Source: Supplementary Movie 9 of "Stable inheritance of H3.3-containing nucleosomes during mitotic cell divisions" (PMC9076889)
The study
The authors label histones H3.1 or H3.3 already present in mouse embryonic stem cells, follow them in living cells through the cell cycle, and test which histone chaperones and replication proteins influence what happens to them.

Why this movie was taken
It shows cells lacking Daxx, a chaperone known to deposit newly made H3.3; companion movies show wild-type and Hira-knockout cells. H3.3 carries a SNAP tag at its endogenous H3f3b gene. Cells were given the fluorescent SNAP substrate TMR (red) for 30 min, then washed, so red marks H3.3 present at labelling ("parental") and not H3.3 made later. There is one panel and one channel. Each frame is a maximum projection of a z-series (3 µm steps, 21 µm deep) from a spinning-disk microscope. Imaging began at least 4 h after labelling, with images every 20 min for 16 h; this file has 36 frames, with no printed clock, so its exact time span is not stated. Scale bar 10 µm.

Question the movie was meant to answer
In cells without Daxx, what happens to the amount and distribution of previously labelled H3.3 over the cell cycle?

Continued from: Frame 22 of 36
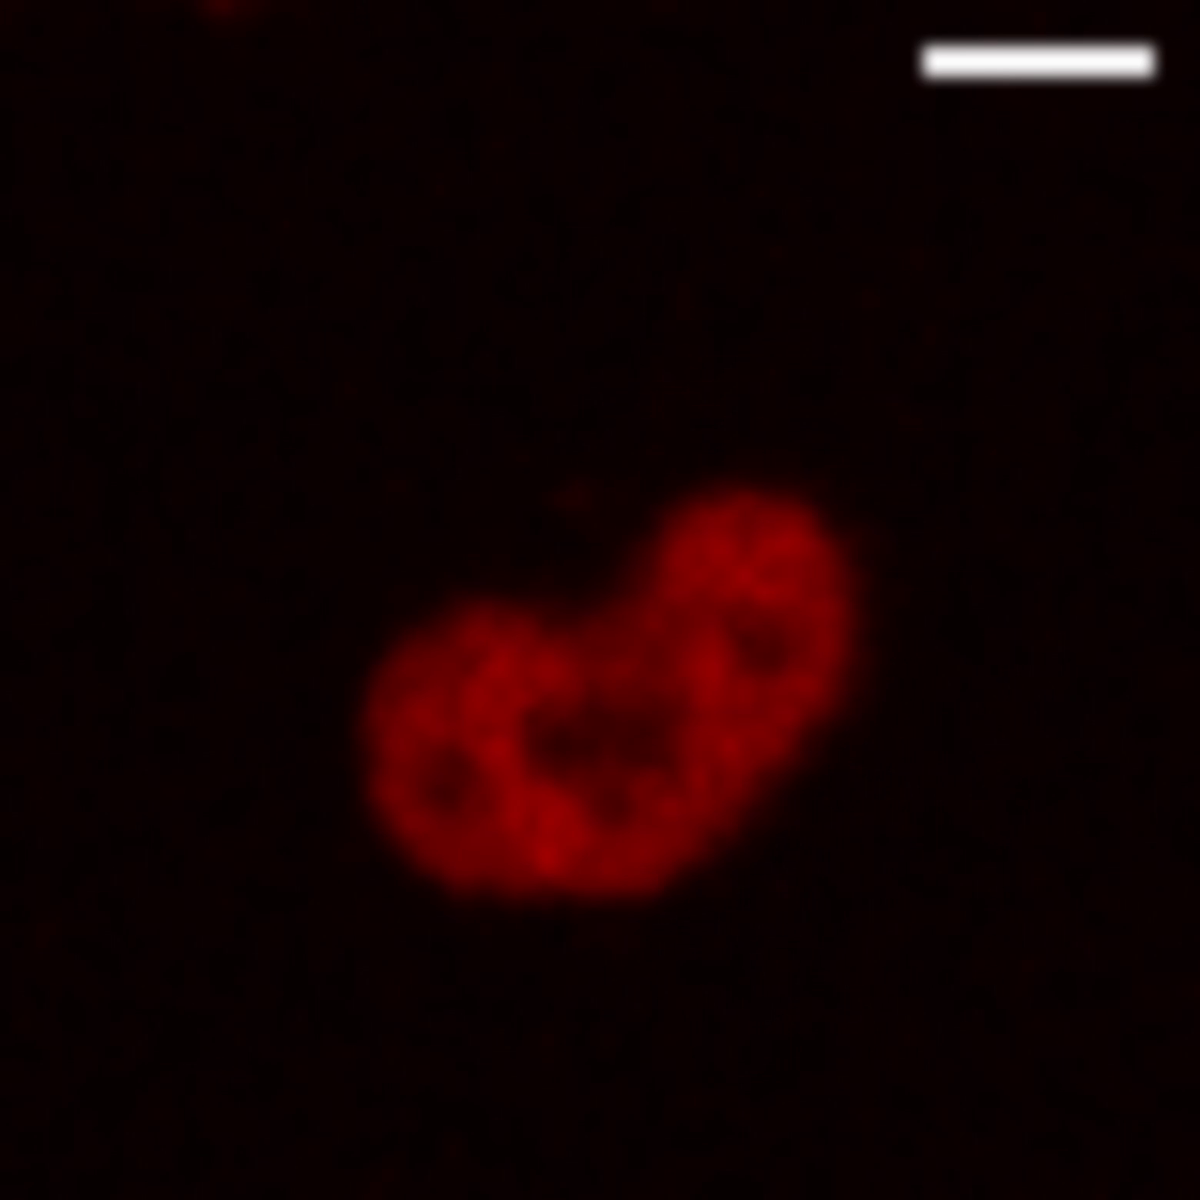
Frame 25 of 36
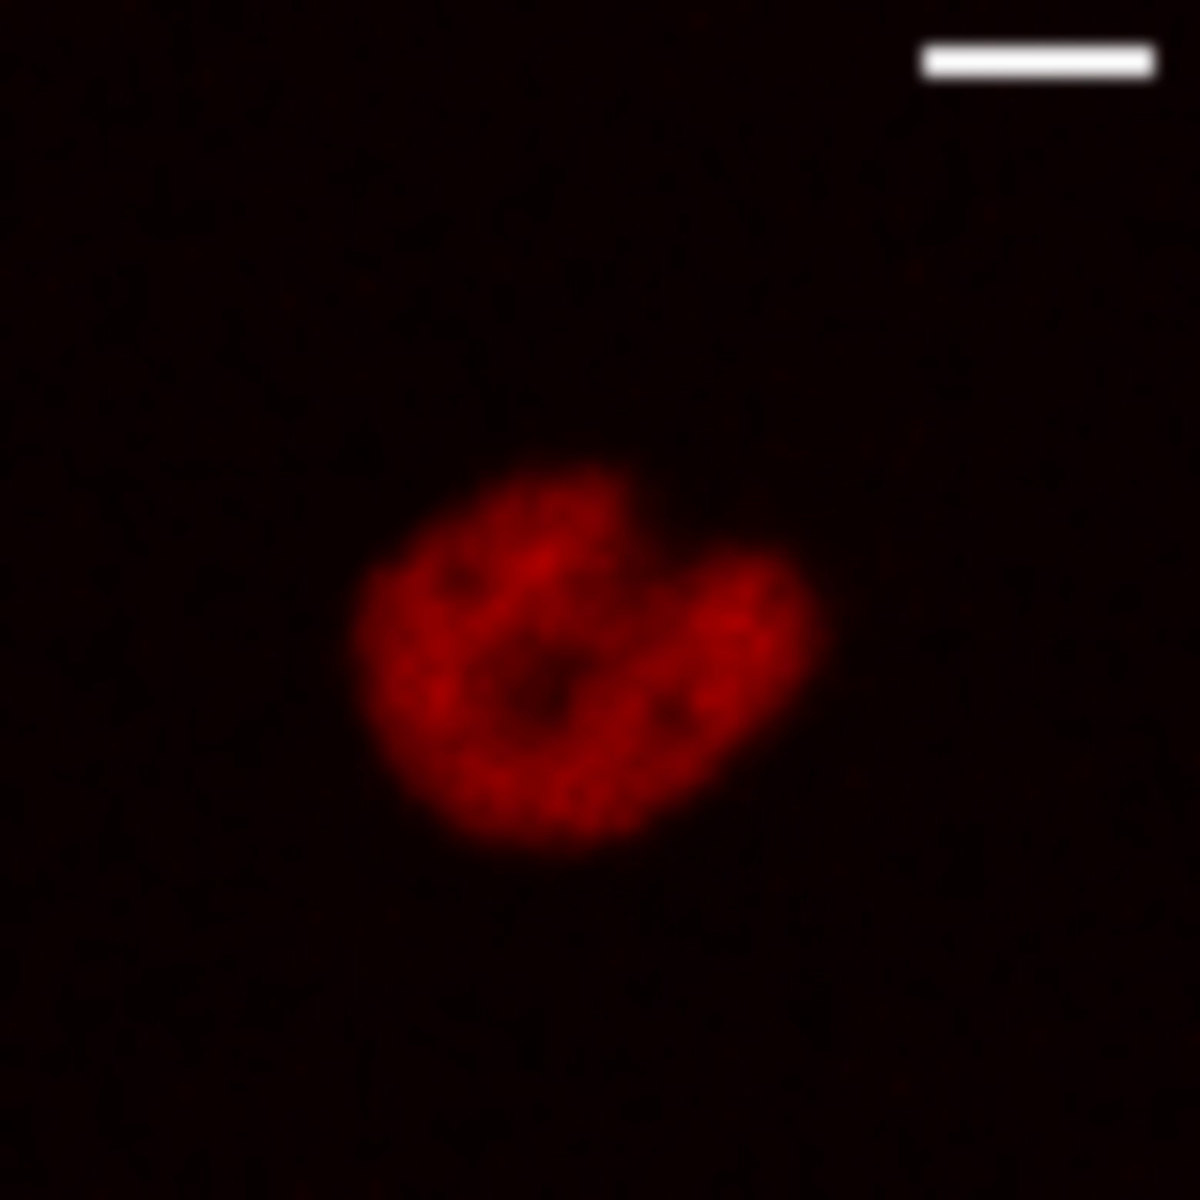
The nucleus is still in interphase, and it now curls and turns as a unit. The dent stays broad for about 40 min, then becomes a narrow, sharp cleft within the last 20 min as the two lobes draw together. The small dim pockets, probably nucleoli, show turning as well as folding: the line joining them swings only slightly at first, then by roughly 40° in the final step, while the distance between them shortens from about 15 to 11 µm. The cleft turns the same way, so the force probably moves with the nucleus, or the whole cell turns. Tilt could explain part of the shortening.

The central gap becomes more compact and rounded as the fold changes, as squeezing or a change of view would predict. Parental H3.3 looks slightly brighter and grainier, especially in the narrow lobe, probably because chromatin is packed into a smaller projected area. Early condensation is possible, but persistent nucleoli and the absence of threads do not support it. Without Daxx, old H3.3 again shows no clear loss.

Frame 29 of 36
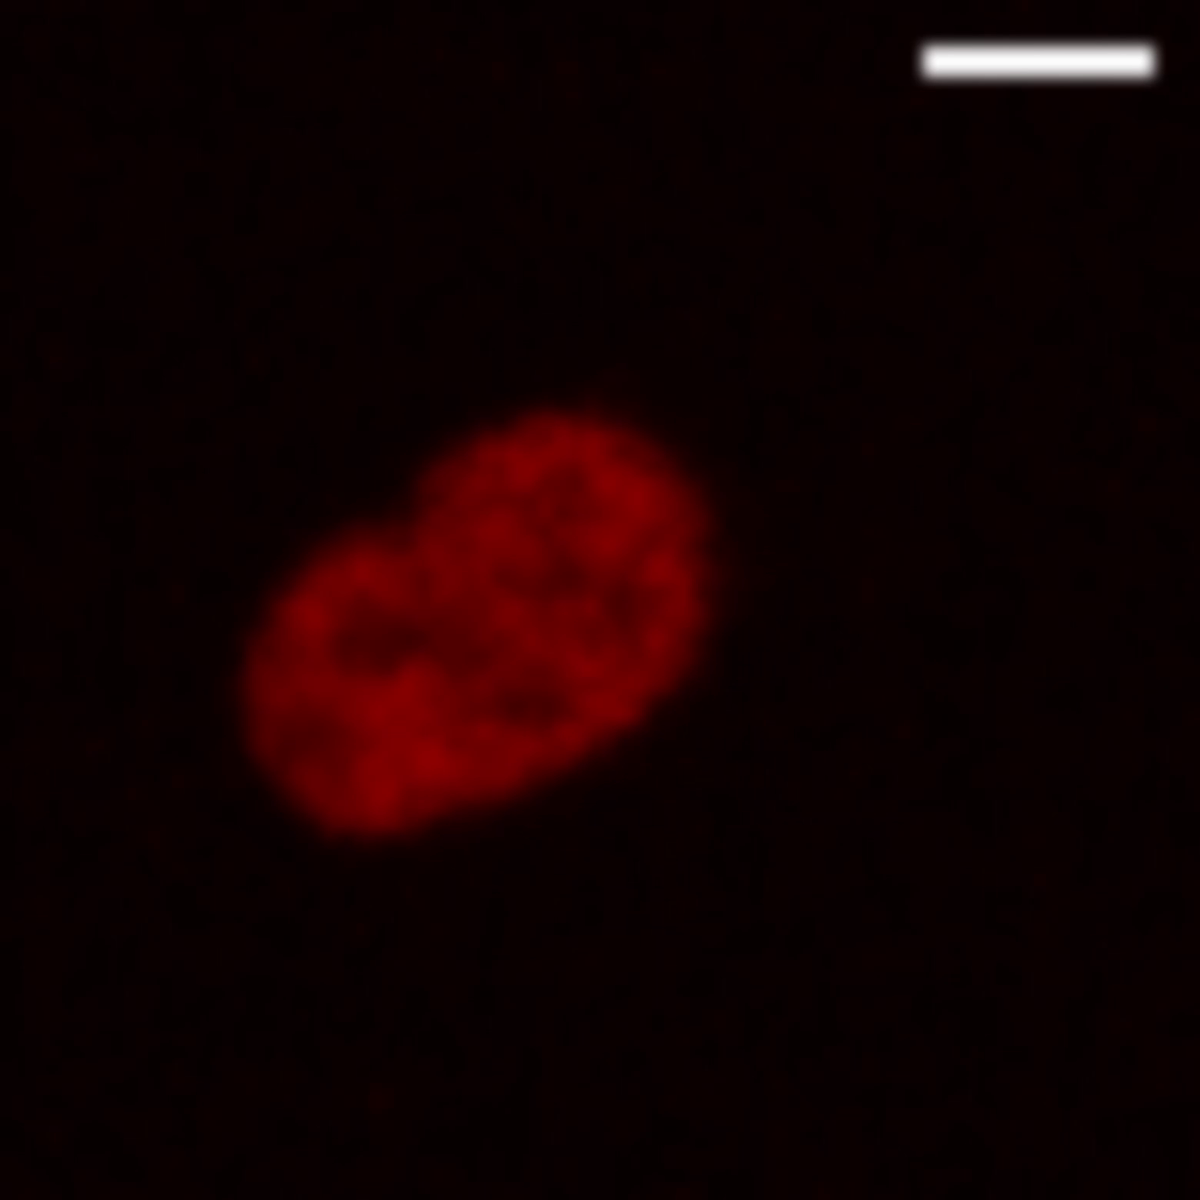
The nucleus springs out of its fold while staying in interphase, so even this sharp cleft was a reversible bend. The cleft lasts about 20 min more, joined to the central gap by a dim trough of probably thin chromatin. It then opens within a single 20 min step into a bean shape that reaches about 24 µm. Release of an outside or cytoskeletal force, with elastic recoil of the envelope and chromatin, would explain such speed.

The central gap becomes a slit, then indistinct. By the end several dim pockets appear across both lobes and the remaining notch lies nearer the other lobe, so the nucleus has probably rolled. Nucleolar rearrangement is also possible, since I cannot match each pocket to an earlier one.

Parental H3.3 dims by about 9% per area as the projected nucleus spreads by about 10%, leaving the summed signal unchanged. This supports packing, rather than early condensation, for the earlier brightening, and leaves no measurable loss to attribute to bleaching or eviction in this interval. Without Daxx most old H3.3 remains, with no regional loss.

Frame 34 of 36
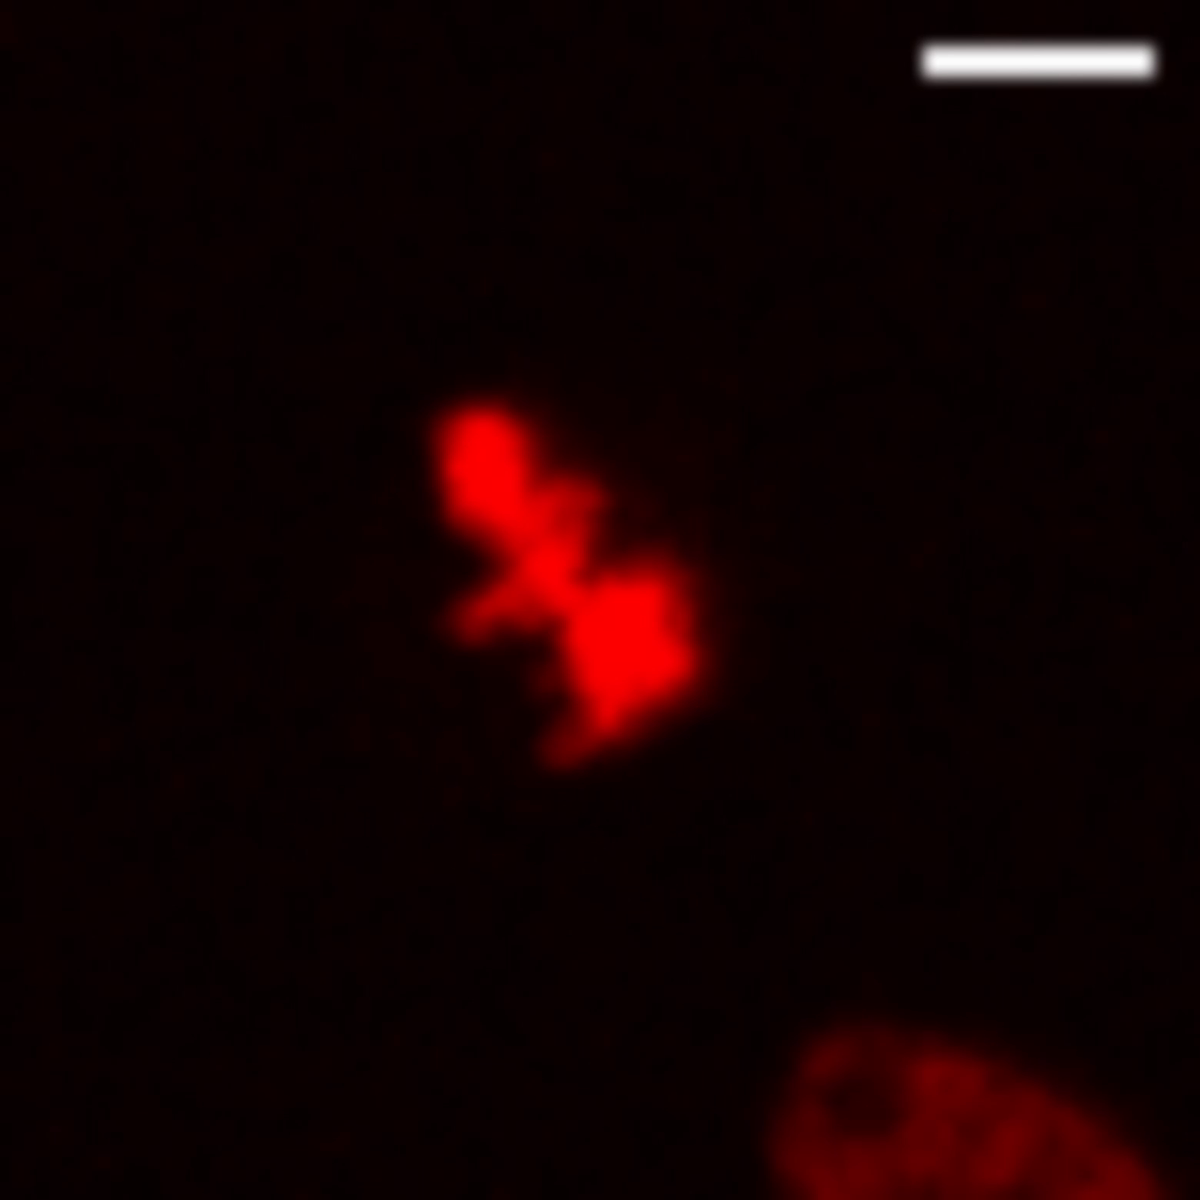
The cell enters mitosis, and its old H3.3 goes with the chromosomes. The nucleus first loses its notch and rounds up over about 80 min. After about 40 min its H3.3 is at its smoothest, with hardly a nucleolar gap visible in projection; over the next 40 min it turns coarser and patchy, perhaps early prophase, although a dim central gap remains. Within one further 20 min step it has become a ragged bar about 16 µm long with protruding arms. This is probably a late prometaphase or metaphase plate seen edge-on, with some chromosomes still aligning. The two unequal masses joined by a thinner middle could instead suggest abnormal early anaphase, but one image cannot settle that.

The jump in brightness reports compaction, not new labelled histone; about an eighth of the chromosome area is saturated, so the total here cannot be measured. Only a very faint H3.3 haze surrounds the chromosomes, so after envelope breakdown nearly all the old pool stays on chromatin without Daxx.

Mouse stem cells in serum are reported to cycle in 11 to 14 h with a G1 of about 2 h [PMC6541595], so the preceding 11 h probably included most of S phase, suggesting substantial retention through replication. A labelled neighbour entering view remains in interphase.

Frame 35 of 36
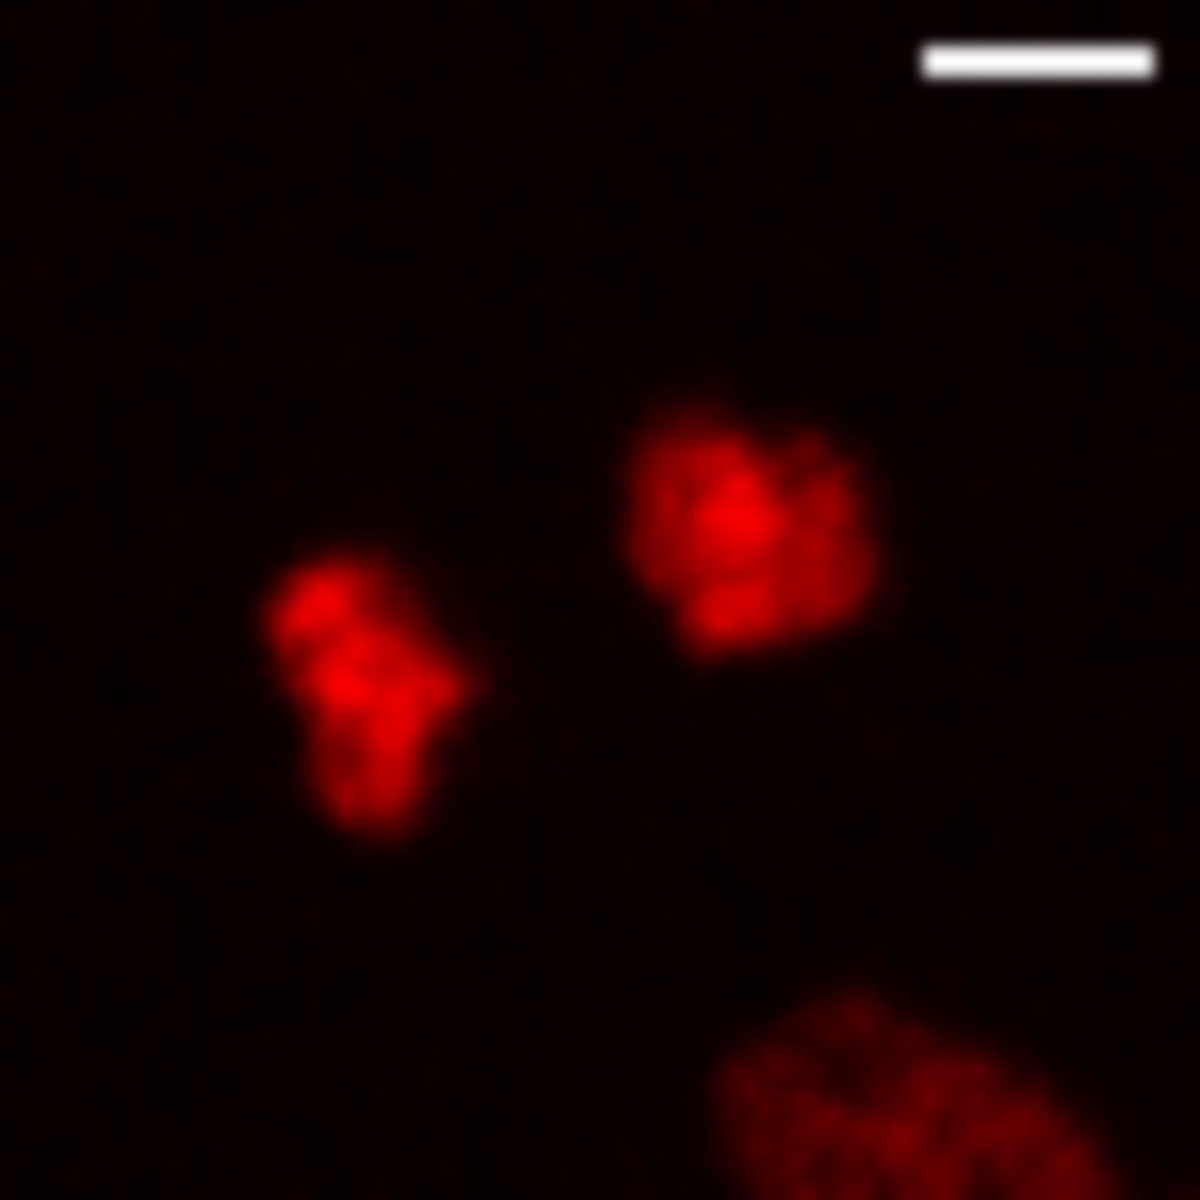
The cell completes chromosome segregation within one 20 min step, and each daughter inherits a large share of the old H3.3. The two chromatin masses lie about 18 µm apart along a line almost perpendicular to the previous bar. That shows the bar was a metaphase or late prometaphase plate seen edge-on, so the abnormal anaphase I raised for frame 34 can be dropped.

The daughters are probably in telophase or very early G1. Their H3.3 is less intense than on the mitotic chromosomes but still clumped, without clear nucleolar gaps, as expected while chromosomes decondense and envelopes reform. One set is broader and slightly dimmer, the other narrower and brighter, and their summed signals split about 52 to 48, so the shares are nearly equal. No H3.3-marked bridge or lagging chromosome remains between them.

Without Daxx, parental H3.3 therefore passes through mitosis on chromatin. Metaphase is partly saturated, but the last interphase image and this one are not. The two daughters together carry about as much projected signal as the mother nucleus did 40 min earlier, within roughly 5%. The halving per daughter is thus dilution by sharing, with no sign of eviction at division.

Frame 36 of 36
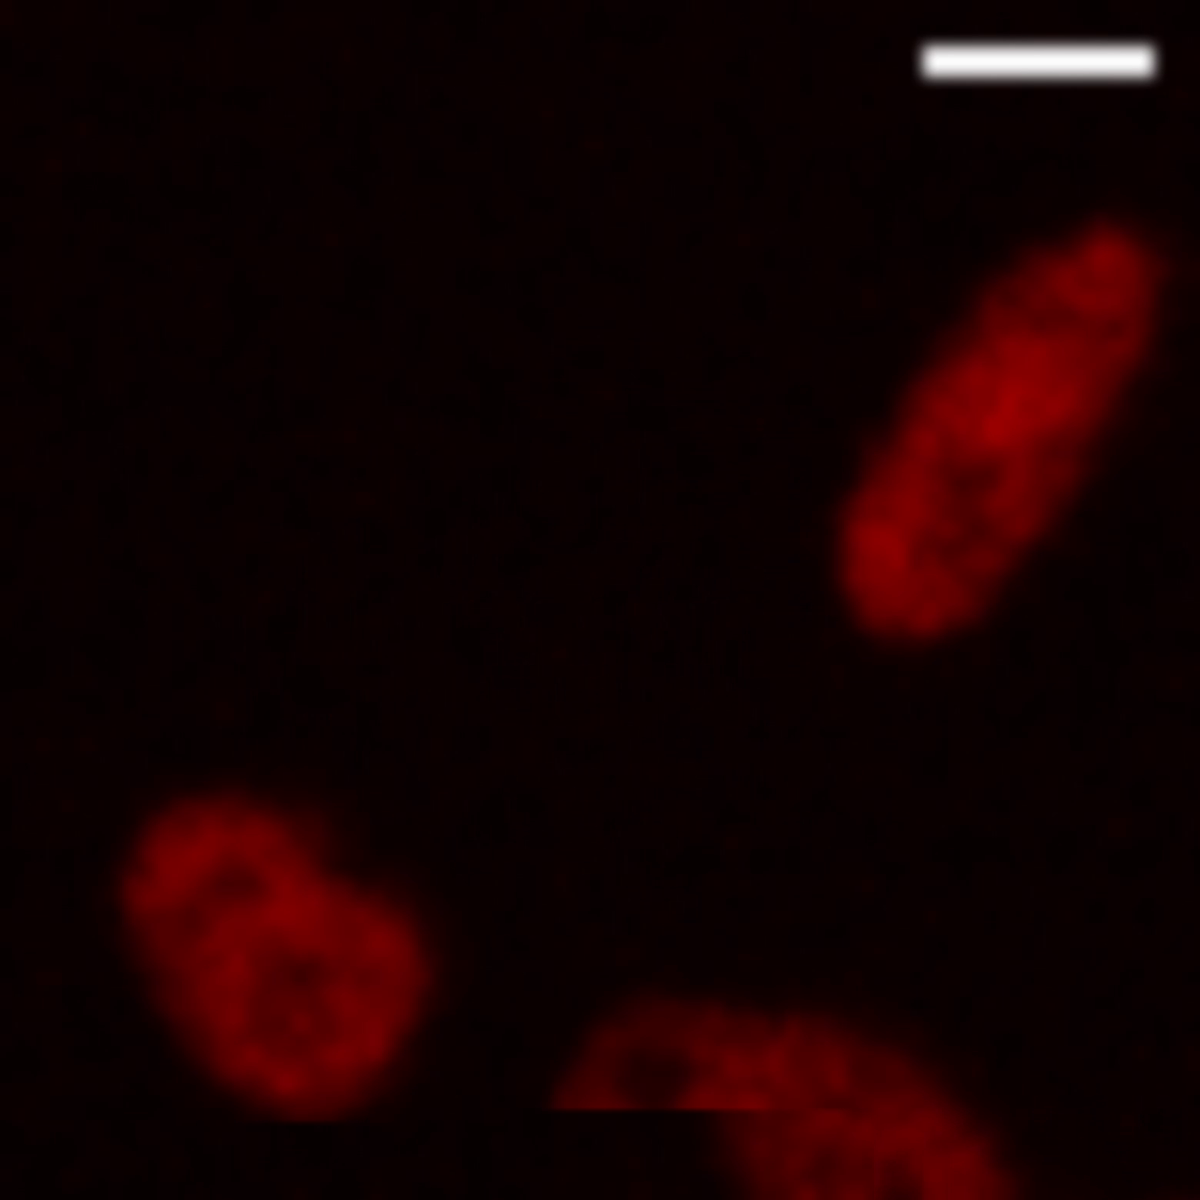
The daughters complete mitotic exit and enter G1, each rebuilding an interphase nucleus around its inherited H3.3. The clumped chromatin has decondensed into a fine texture in larger, smooth-edged nuclei, with small dim pockets that are probably reforming nucleoli. Each nucleus enlarges in projection by roughly half, from about 85 to 100 µm² to about 135 to 145 µm², while its brightness per area falls by a third or so. The signal summed over each nucleus changes little, as expected if the same histones spread out rather than being suddenly evicted.

The daughters have similar projected areas and brightness, despite one being elongated and the other rounder with a shallow notch, and their summed signals split about 54 to 46. This again supports roughly equal shares. Their separation grows from about 18 to 38 µm, too far for spindle elongation alone. They move in opposite directions by about 12 µm each, so field drift is not the cause; respreading and crawling apart are likely, although no cell borders are visible. A straight cut in the image removes part of the interphase neighbour and may trim the rounder daughter.

In this lineage, old H3.3 remains on chromatin through division without Daxx. Small losses at repeats cannot be judged here, and S phase was never marked.

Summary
Parental H3.3 sits in nucleosomes, so it moves with the chromatin, and what remains is shared when the cell divides. At 20 min per frame, the Daxx-lacking cell spends about 10 h 40 min in visible interphase. Its soft nucleus turns, dents and rolls while H3.3 stays spread around probable nucleoli. It folds into a kidney shape by 7 h, curls into a sharp cleft by 8 h, and springs open by about 8 h 40 min. Brightness per area falls by about a quarter by 7 h, but the projected nucleus spreads by about a quarter too. The signal summed over the nucleus falls by only about 6% by then and 13% by 10 h 40 min, so spreading explains most of the dimming; bleaching or slow eviction could explain the rest.

The nucleus then rounds up and its H3.3 coarsens. By 11 h it is compacted on a ragged metaphase or late prometaphase plate. By 11 h 20 min the chromosomes have segregated, and by 11 h 40 min two daughters have finely textured, early G1 nuclei of similar area and brightness. S phase probably occurred before mitosis, given the reported 11 to 14 h cycle with a G1 of about 2 h in serum [PMC6541595], but was not marked. In the wild-type geminin companion (Movie 16), geminin begins to rise about 12 h before mitosis if its spacing is also 20 min.

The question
The movie answers this partly. Without Daxx, most of the old H3.3 appears to be retained through interphase, without abrupt loss or lasting regional depletion (frames 1, 12, 22). It stays on mitotic chromosomes (frame 34) and passes to both daughters in nearly equal shares, about 52 to 48, whose sum matches the mother's last interphase signal within about 5% (frames 33 and 35).

The companions look alike. Over the same interphase stretch, summed signal changes by about +7%, −3% and −14 to −19% in three wild-type cells and −5% in a Hira-knockout cell, so the −13% here lies within the wild-type spread. This shows no large effect of losing Daxx, but it is one cell per movie.

Amount is less certain than distribution. Maximum projections do not give true total signal, metaphase is partly saturated, bleaching is uncorrected and one daughter may be trimmed in the last frame. Modest loss, or loss confined to repeats, could go unseen. Retention through replication is inferred.

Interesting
The nucleus folds deeply and recovers, opening from its cleft within one 20 min step. This suggests changing cytoskeletal or neighbour forces on a soft envelope. The deformation is certain, its cause unknown. Notches or bends also appear in Hira-knockout and wild-type companions, so folding itself is not specific to Daxx loss. Imaging microtubules, actin and lamin, with drugs against each filament system, would test the cause.

The daughter nuclei move from about 18 to 38 µm apart in the last 20 min, farther than in the companions opened, where daughters end touching or up to about 29 µm apart. Active respreading and crawling, perhaps with weak adhesion between sisters, could explain it. The separation is clear, the mechanism a guess, and one cell cannot tie it to Daxx. A membrane marker and faster imaging, with ROCK inhibition or E-cadherin blockade after cytokinesis, would help.

Chromosome arms protrude from an uneven plate, yet by the next frame no lagging chromosome or bridge is visible. Ragged, protruding chromosomes also appear in wild-type and Hira-knockout mitoses, so ordinary late alignment is the likelier reading. Imaging kinetochores and spindles every minute in many wild-type, knockout and Daxx-rescued cells would decide.

